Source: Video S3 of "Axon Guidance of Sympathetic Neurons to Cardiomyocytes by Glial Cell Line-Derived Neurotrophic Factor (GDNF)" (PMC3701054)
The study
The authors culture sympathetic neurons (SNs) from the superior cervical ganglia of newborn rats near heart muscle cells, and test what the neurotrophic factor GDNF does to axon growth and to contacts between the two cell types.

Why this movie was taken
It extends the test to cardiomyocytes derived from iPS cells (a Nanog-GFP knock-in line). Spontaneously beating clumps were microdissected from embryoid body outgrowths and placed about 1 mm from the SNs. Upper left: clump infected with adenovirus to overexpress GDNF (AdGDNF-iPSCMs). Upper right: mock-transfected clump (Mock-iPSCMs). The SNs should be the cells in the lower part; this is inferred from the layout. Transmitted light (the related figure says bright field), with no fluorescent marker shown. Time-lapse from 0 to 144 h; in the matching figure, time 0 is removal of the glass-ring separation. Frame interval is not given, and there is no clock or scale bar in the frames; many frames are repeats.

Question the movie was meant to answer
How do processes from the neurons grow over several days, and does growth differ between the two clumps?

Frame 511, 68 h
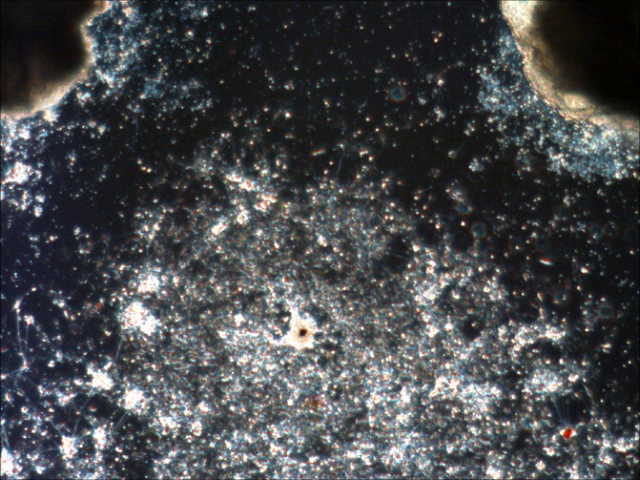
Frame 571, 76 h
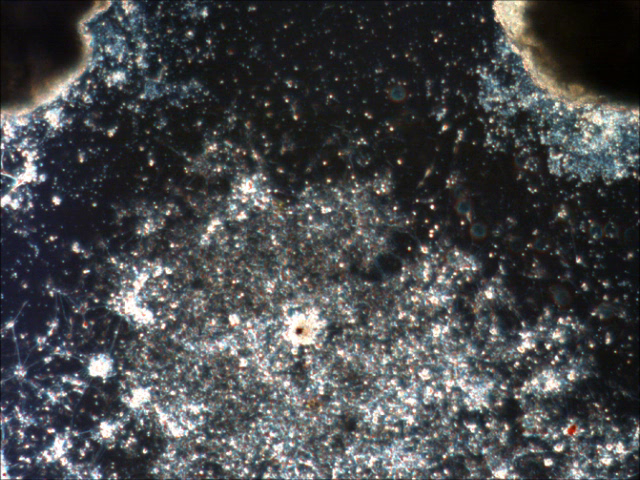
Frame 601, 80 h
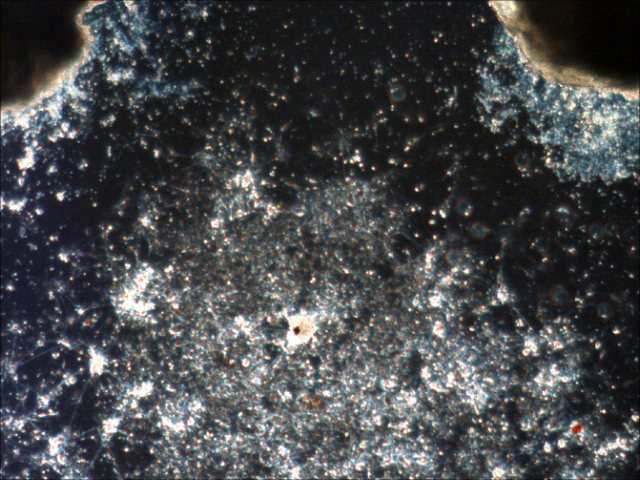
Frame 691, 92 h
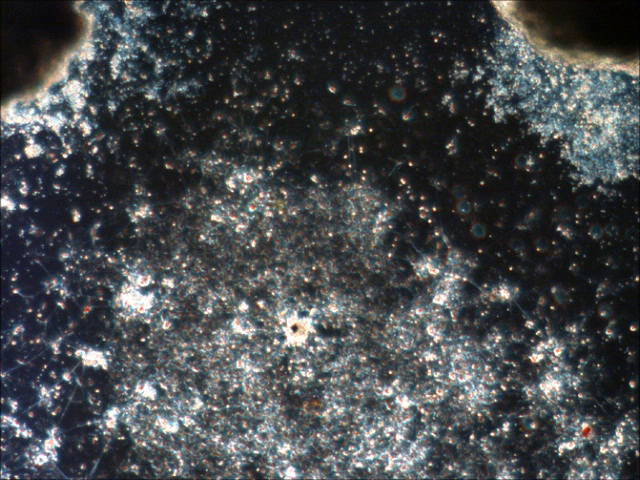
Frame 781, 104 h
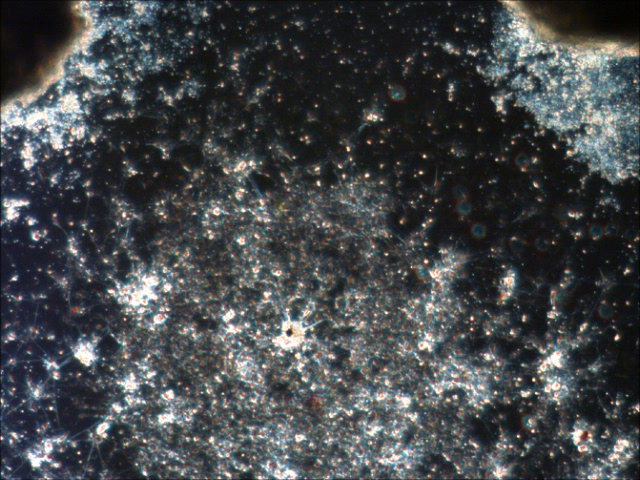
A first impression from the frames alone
The mock-facing flank appears to lose established carpet, so the asymmetry may partly reflect regression rather than only weaker growth. Seen: at about 44-68 h the mock-facing flank is well covered by clusters and granular carpet. By about 104-116 h much of that ground is dark, with isolated clusters left outside a sheet margin that has moved inward. The notes measured gain ahead of the front, not loss behind it. Known: neurotrophic factors can support survival and maintenance as well as growth, and newborn sympathetic neurons depend on trophic support. Inference: excess GDNF might preserve neurites or adhesion on the near side while the far side prunes, dies or is pulled inward. Unequal plating, contraction of the whole sheet or local detachment would look similar, and one culture cannot decide between them.

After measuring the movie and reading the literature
Nerve-cell sheet splits and clears beside control tissue
In one dish filmed for six days, the nerve-cell sheet lost more of the ground it had covered on the side facing the ordinary heart-cell clump than on the side facing the growth-factor clump, while it opened into holes, bunched into clumps and pulled apart; whether cells or fibres died was not tested.

The cause of the clearing cannot be settled here: no movie swaps the clump sides, none has mock on both sides, and there is no death or neurite label. What follows concerns one dish, with one partial comparison.

The neuronal sheet in Video S3 does lose ground it once held, more so beside the mock clump. The movie has 37 distinct images and little drift. Behind the front, the mock flank lost more cover in 51 of 54 overlapping measurements by 104-116 h and 52 of 54 by 124-140 h, with a median excess of about a fifth of the band. On ground steadily covered at 44-68 h, the outermost mock zone kept 23% and the GDNF zone 80%; by exposure-scaled texture, 58% and 79%. Two tight masks reverse the early sign. The GDNF flank also loses cover, and the sheet centre thins as much as the mock flank, so the left side is partly the exception because it is preserved.

The manner of loss is visible. From 68 to 140 h the mock-side carpet opens into holes, cells gather into clusters, and straight fibres join these to the main sheet. Of the flow points in the outer mock zone 31 of 35 move outward and none inward, while the nearer flank moves slightly inward (9 of 21 inward, 4 outward). That is a sheet parting, not a front withdrawing as one. The GDNF flank also formed clusters and cables, earlier, and its points then moved outward (20 of 21). Scatter falls more on the mock half (0.64 vs 0.79 at 108 h), which regrouping within view does not explain; some detachment or death remains possible.

Video S2, with ventricular myocytes, clears on both flanks as its sheet contracts. The mock flank loses more in 28 of 36 late measurements, but only texture is consistent (18 of 18); mean intensity is mixed (10 of 18). Video S1 cannot test sidedness.

General coarsening and splitting, with poor refilling on the mock side, is the best account (about 60%). Trophic pruning or death is about 20%. Tension and a GDNF role are inferred.

The paper reports growth toward GDNF and an endpoint axon cover. Its Figure 5 shows a shrinking sheet without comment; Figure S2, which covers this experiment, could not be opened. Clustering with straight neurite bundles is known in hippocampal neurons. What remains is the one-sided clearing, and a caution that endpoint comparisons may mix gain on one side with loss on the other.

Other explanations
1) Trophic loss: pruning or death for want of GDNF. For: sidedness in S3 (51 of 54) and the texture repeat in S2 (18 of 18); greater scatter loss on the mock half; no exogenous GDNF in these dishes by the Methods; trophic dependence of newborn sympathetic neurons (established). Against: no fragmentation wave seen by eye and outlying clusters persist to 140 h; GDNF flank in S2 also clears. Not tested: no death or neurite marker. About 20%.
2) Whole sheet shifting toward GDNF. For: centre moves about 13 px left by 104 h and 21 px by 140 h. Against: 31 of 35 outer mock points move the other way. About 7% as main cause.
3) Unequal plating or geometry: second bright aggregate at lower right at 0 h, unequal clumps. Cannot be excluded with one dish. About 10%.
4) Optical artefact (left blue haze, dimming, thresholds). Against: red channel and texture agree in 34 of 36 measurements at 104-116 h. About 3%.

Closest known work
Nearest opened: PMC3222678: evenly plated rat hippocampal neurons gather into soma clusters with straight fasciculated neurites, attributed to tension. Same: clustering with straight cables. Different: hippocampal, patterned substrate, no paired targets, no one-sided clearing. Left as new: only the description of one-sided clearing behind a sympathetic front. PMC6728047 (opened): sympathetic explants show one-sided outgrowth with or without NGF and without known tropic cues; concerns outgrowth, not loss, and warns against reading one-sidedness in one dish. PMC3701054 (source, opened): same dishes, growth toward GDNF only. PMC6783273, PMC3904852 (listings only): self-organised clustering. PMC3256215 (listing only): death of sympathetic neurons after NGF withdrawal.

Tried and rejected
Stage drift and focus (small). Single-front mask (two settings reverse the sign, so a 54-setting grid and a persistent-cover test were run). Earlier wording that the red channel always agrees was too strong: one red setting reverses. Simple inward contraction of the mock flank in S3: outer points move outward. Uniform leftward shift. Red debris as fiducial: jumps up to about 20 px, not used. Figure S2: not available.

